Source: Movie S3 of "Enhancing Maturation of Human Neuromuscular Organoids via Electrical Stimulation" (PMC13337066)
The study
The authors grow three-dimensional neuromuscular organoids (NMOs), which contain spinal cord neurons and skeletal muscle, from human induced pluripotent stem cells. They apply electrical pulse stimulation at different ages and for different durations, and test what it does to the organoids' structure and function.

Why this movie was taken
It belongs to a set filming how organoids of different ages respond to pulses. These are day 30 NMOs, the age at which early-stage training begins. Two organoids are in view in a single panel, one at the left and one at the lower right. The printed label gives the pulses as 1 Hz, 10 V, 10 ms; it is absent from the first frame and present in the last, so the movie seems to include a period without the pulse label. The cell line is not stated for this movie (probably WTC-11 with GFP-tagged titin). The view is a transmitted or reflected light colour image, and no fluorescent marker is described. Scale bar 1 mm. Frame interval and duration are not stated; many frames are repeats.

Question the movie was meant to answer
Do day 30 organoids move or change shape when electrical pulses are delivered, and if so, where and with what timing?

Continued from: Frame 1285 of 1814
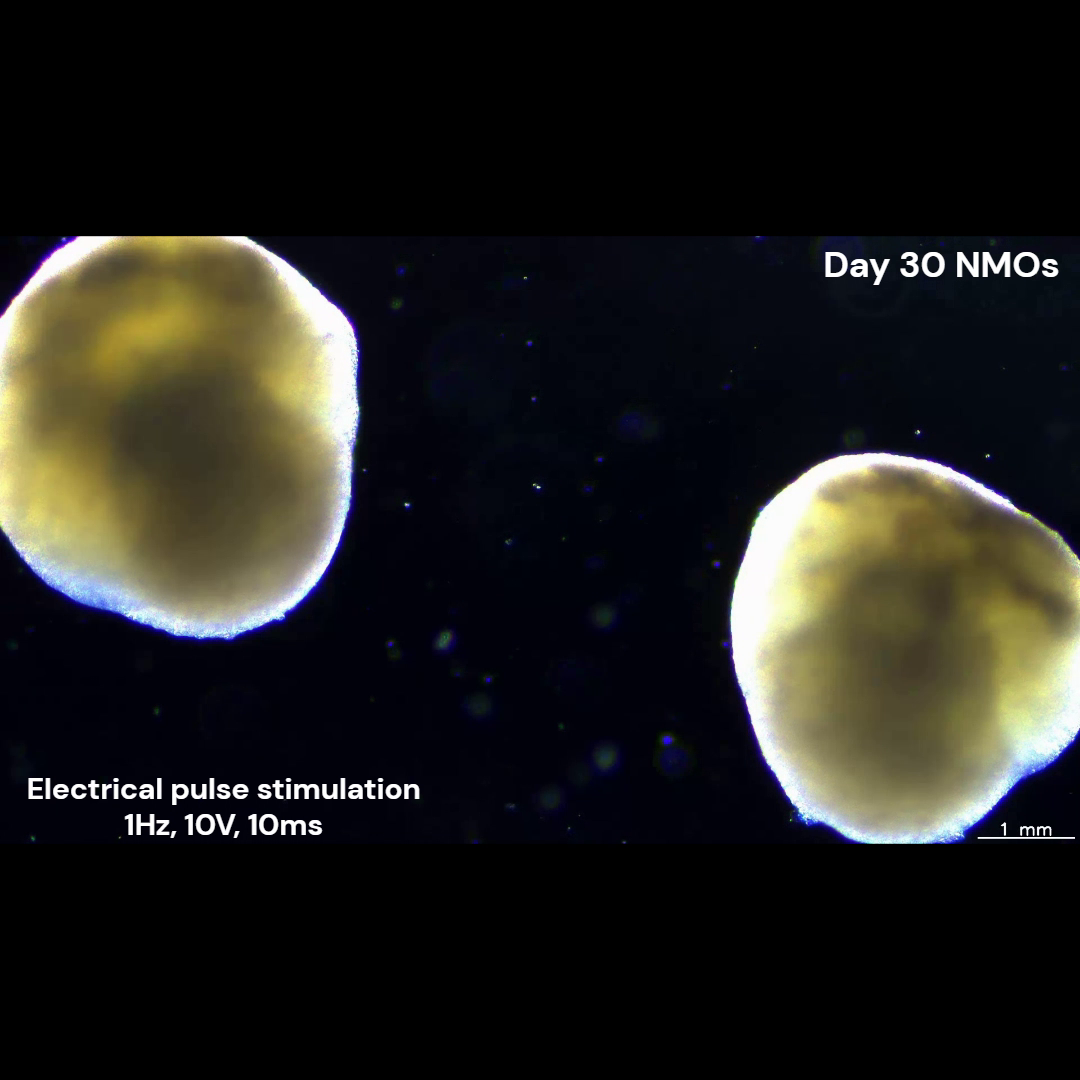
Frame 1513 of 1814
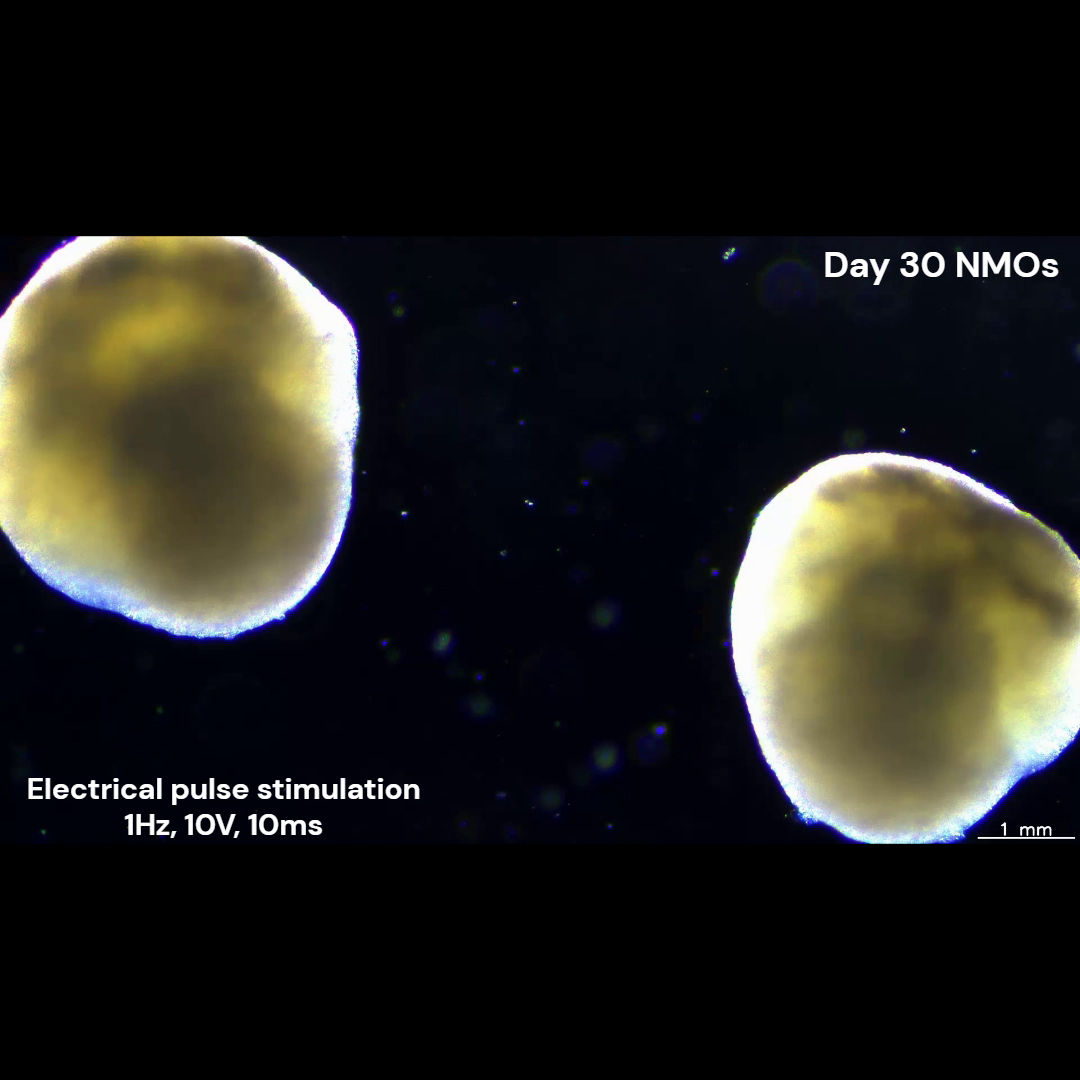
The left organoid keeps its small twitch in step with the pulses, and continued pacing neither strengthens nor abolishes it. Its inner flank moves by about 6–7 µm at each cycle, as in the preceding stretch, with the lower pole moving out by 2–3 µm. The second organoid shows no delayed response: its inner flank and dense band hold within a few micrometres, and neither outline shows slow contracture or swelling.

Mature skeletal muscle can strengthen its twitches during repeated low-frequency stimulation, partly because myosin light-chain phosphorylation makes crossbridges more sensitive to calcium. No such build-up is visible here, which probably means too little organised contractile tissue is available to potentiate, or that potentiation is balanced by reduced calcium release. In the second organoid, pulses that fail to excite the muscle would look the same as muscle too weak to move its border.

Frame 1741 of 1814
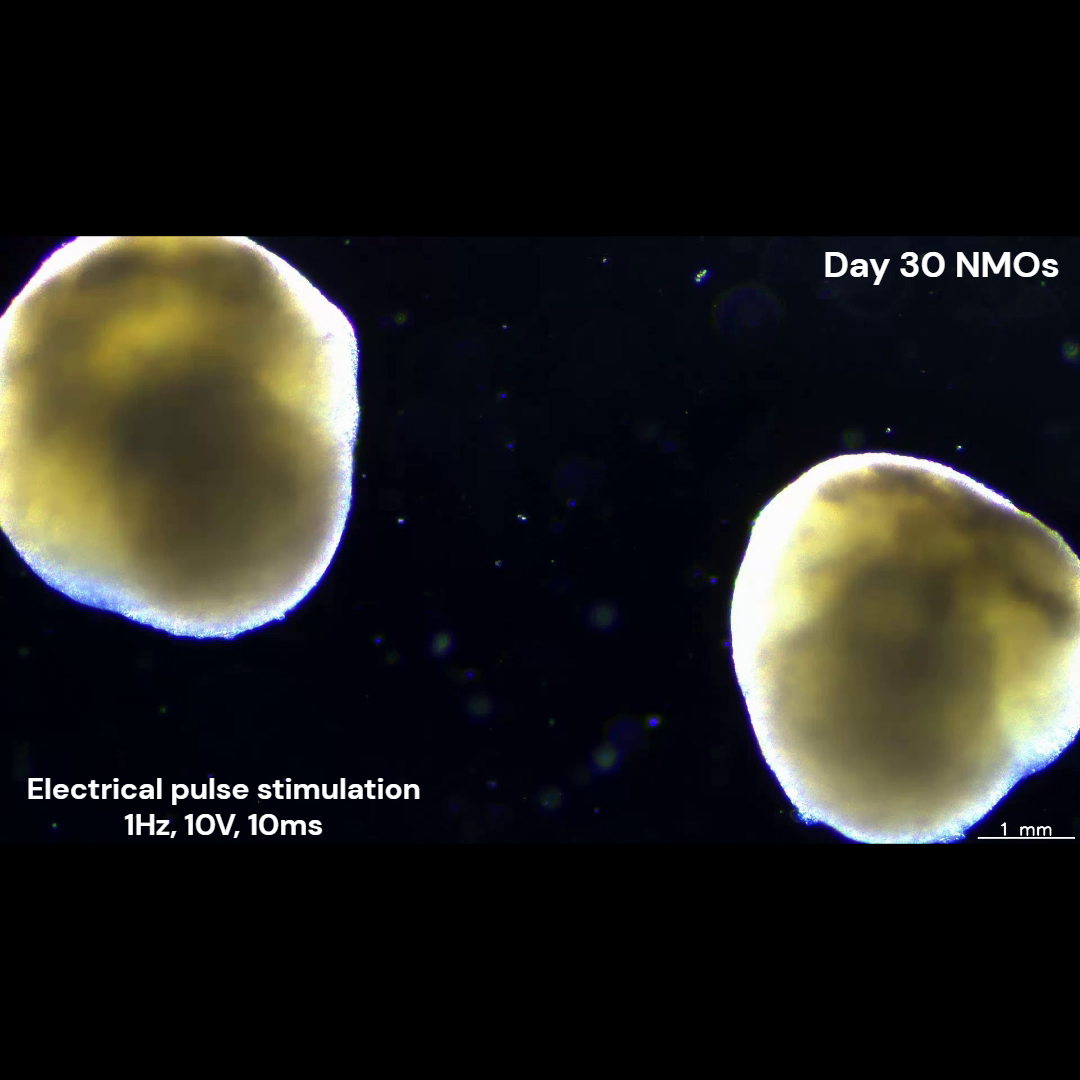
The left organoid is still twitching with the pulses, eight more times at the same spacing, by about 6 µm at its inner flank. The second organoid stays mechanically quiet, with any twitch within a few micrometres. Particles between them keep drifting several tens of micrometres, so slow flow is not what moves the left organoid's border back and forth.

Across the movie so far, both organoids gave large twitches soon after the pulse label appeared, and these shrank within about ten cycles. The left organoid then settled to a small, lasting response, while the second stopped moving visibly. The day 30 tissue can therefore follow 1 Hz pulses, but only weakly once the first seconds have passed, probably because few of its fibres have enough aligned sarcomeres to move millimetres of tissue. Calcium imaging could show whether cells in the second organoid are excited without visible shortening, and blocking acetylcholine receptors could test whether any response passes through neuromuscular junctions.

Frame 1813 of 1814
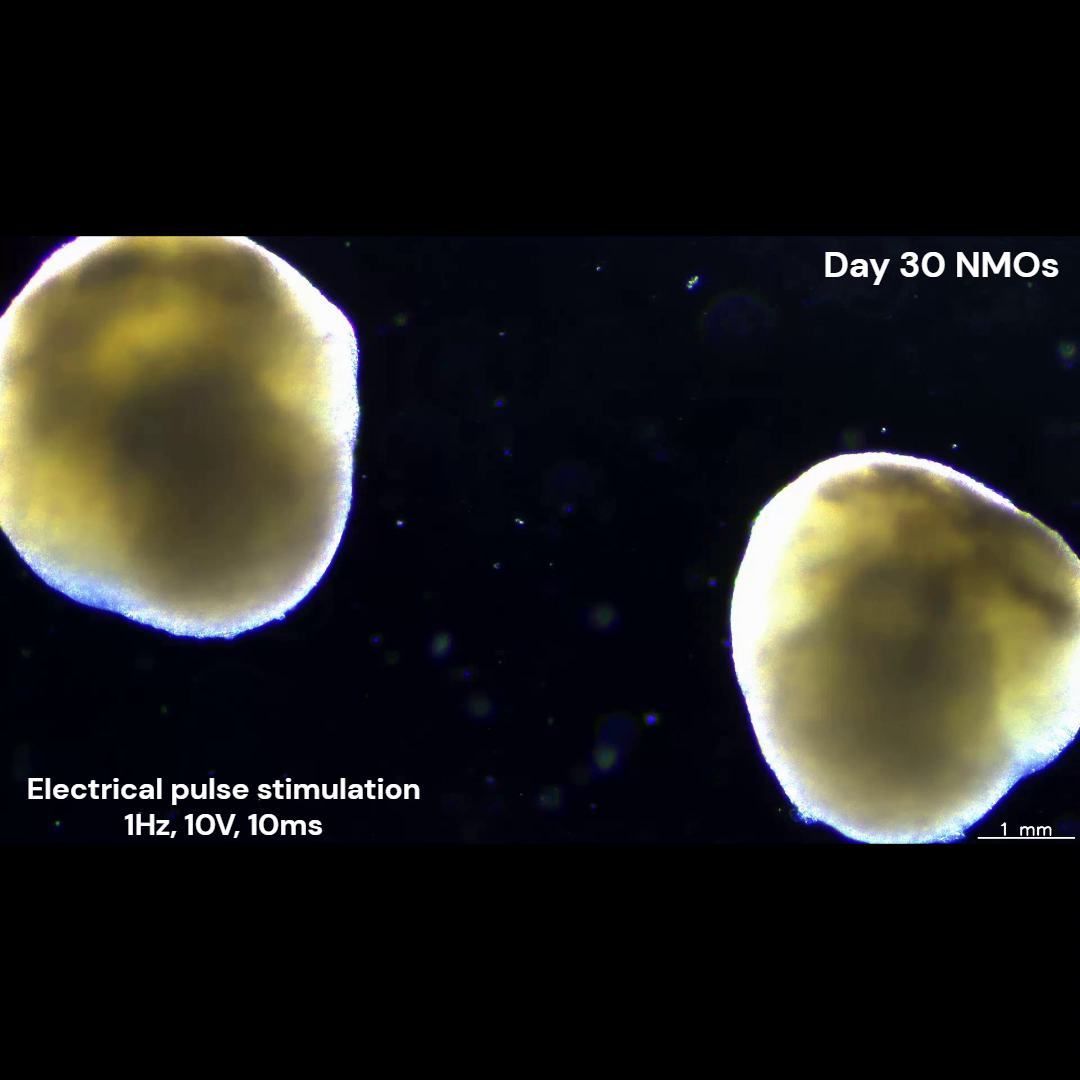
The left organoid ends the movie still making small twitches with the pulse label on, two more in this short stretch, while the second organoid stays mechanically quiet. The left twitch is several micrometres at the inner flank, close to its size over the preceding stretches, so a small population of fibres still couples each pulse to shortening. Particles keep creeping past, and this flow does not follow the rhythm of the border.

Neither organoid has quite returned to its resting position. The second organoid's inner flank remains about 35 µm from it, mostly as a shift of the whole organoid, and the left organoid's inner flank and lower pole remain about 12 µm displaced. Residual muscle tone, viscous tissue or slight passive movement could explain this. The label never goes off, so the movie does not test recovery after stimulation. The large early twitches were not sustained, which fits immature muscle whose calcium release or membrane excitability falls under pacing; why the second organoid stopped is unknown.

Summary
Neuromuscular organoids combine human spinal cord neurons with skeletal muscle. A pulse can excite motor axons, which release acetylcholine onto muscle, or depolarise muscle directly. Calcium release then drives myosin, but fibres need enough sarcomeres and alignment to move millimetres of tissue.

Both day 30 organoids were still without pulses (frames 1–321). The pulse label was on by frame 325, and by 329 both moved. The left organoid changed shape: its inner flank retreated about 70 µm by frame 341 while its lower pole pushed out about 40 µm. The second moved about 110 µm away from its neighbour, largely as one body. Both partly relaxed by 357, then twitched again about every 30 frames, reaching about 80 and 140 µm near frame 400.

The twitches then shrank. The second organoid showed none that could be resolved after about frame 480. The left organoid kept twitching to the end, by about 15 µm in frames 481–601 and 10 µm in 601–829, then a steady 5–7 µm. The label stayed on, so recovery after pulses was not tested.

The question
Yes, the organoids move when pulses are delivered, strongly at first and then weakly. The left organoid's inner flank and lower pole move in opposite senses, which is a true change of shape. The second organoid mostly shifts as a whole for about five cycles and then creeps back.

The timing fits the pulses. The left organoid makes about 50 twitches between frame 325 and the end, roughly 30 frames apart, and none before. This matches 1 Hz if playback is about 30 frames per second, which is not stated. Muscle contraction is the best explanation, because the twitch deforms the tissue, relaxes and repeats, and fluid nearby moves less than the borders. A direct physical effect of the field is not excluded without non-contracting tissue as a control. Nerve involvement is untested here. In the same study's day 60 movie, small movement at the pulse rhythm continued after curare (10 nM) was added, which would suggest direct muscle excitation if that dose blocks the receptors.

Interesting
First, the response falls about tenfold and then holds steady in the left organoid. Some fibres may drop out, or calcium release per pulse may fall to a balanced level. Confidence is high for the decline and low for its cause. Calcium imaging with logged pulses, plus a rest and restart, would separate these.

Second, only the left organoid keeps a visible twitch. Muscle content, fibre alignment or local field may differ, or the second organoid's muscle may lie outside the view. Confidence is high for the difference and low for its cause. Filming whole organoids, rotating them in the field, then staining titin and neurofilament, would test this.

Third, a displacement remains after the twitches shrink: about 35 µm in the second organoid and 12 µm in the left at the end. It could be residual tone, viscous tissue or, in the second organoid, a passive shift. Confidence is moderate. Filming after pulses stop, with and without a myosin inhibitor, would test it.

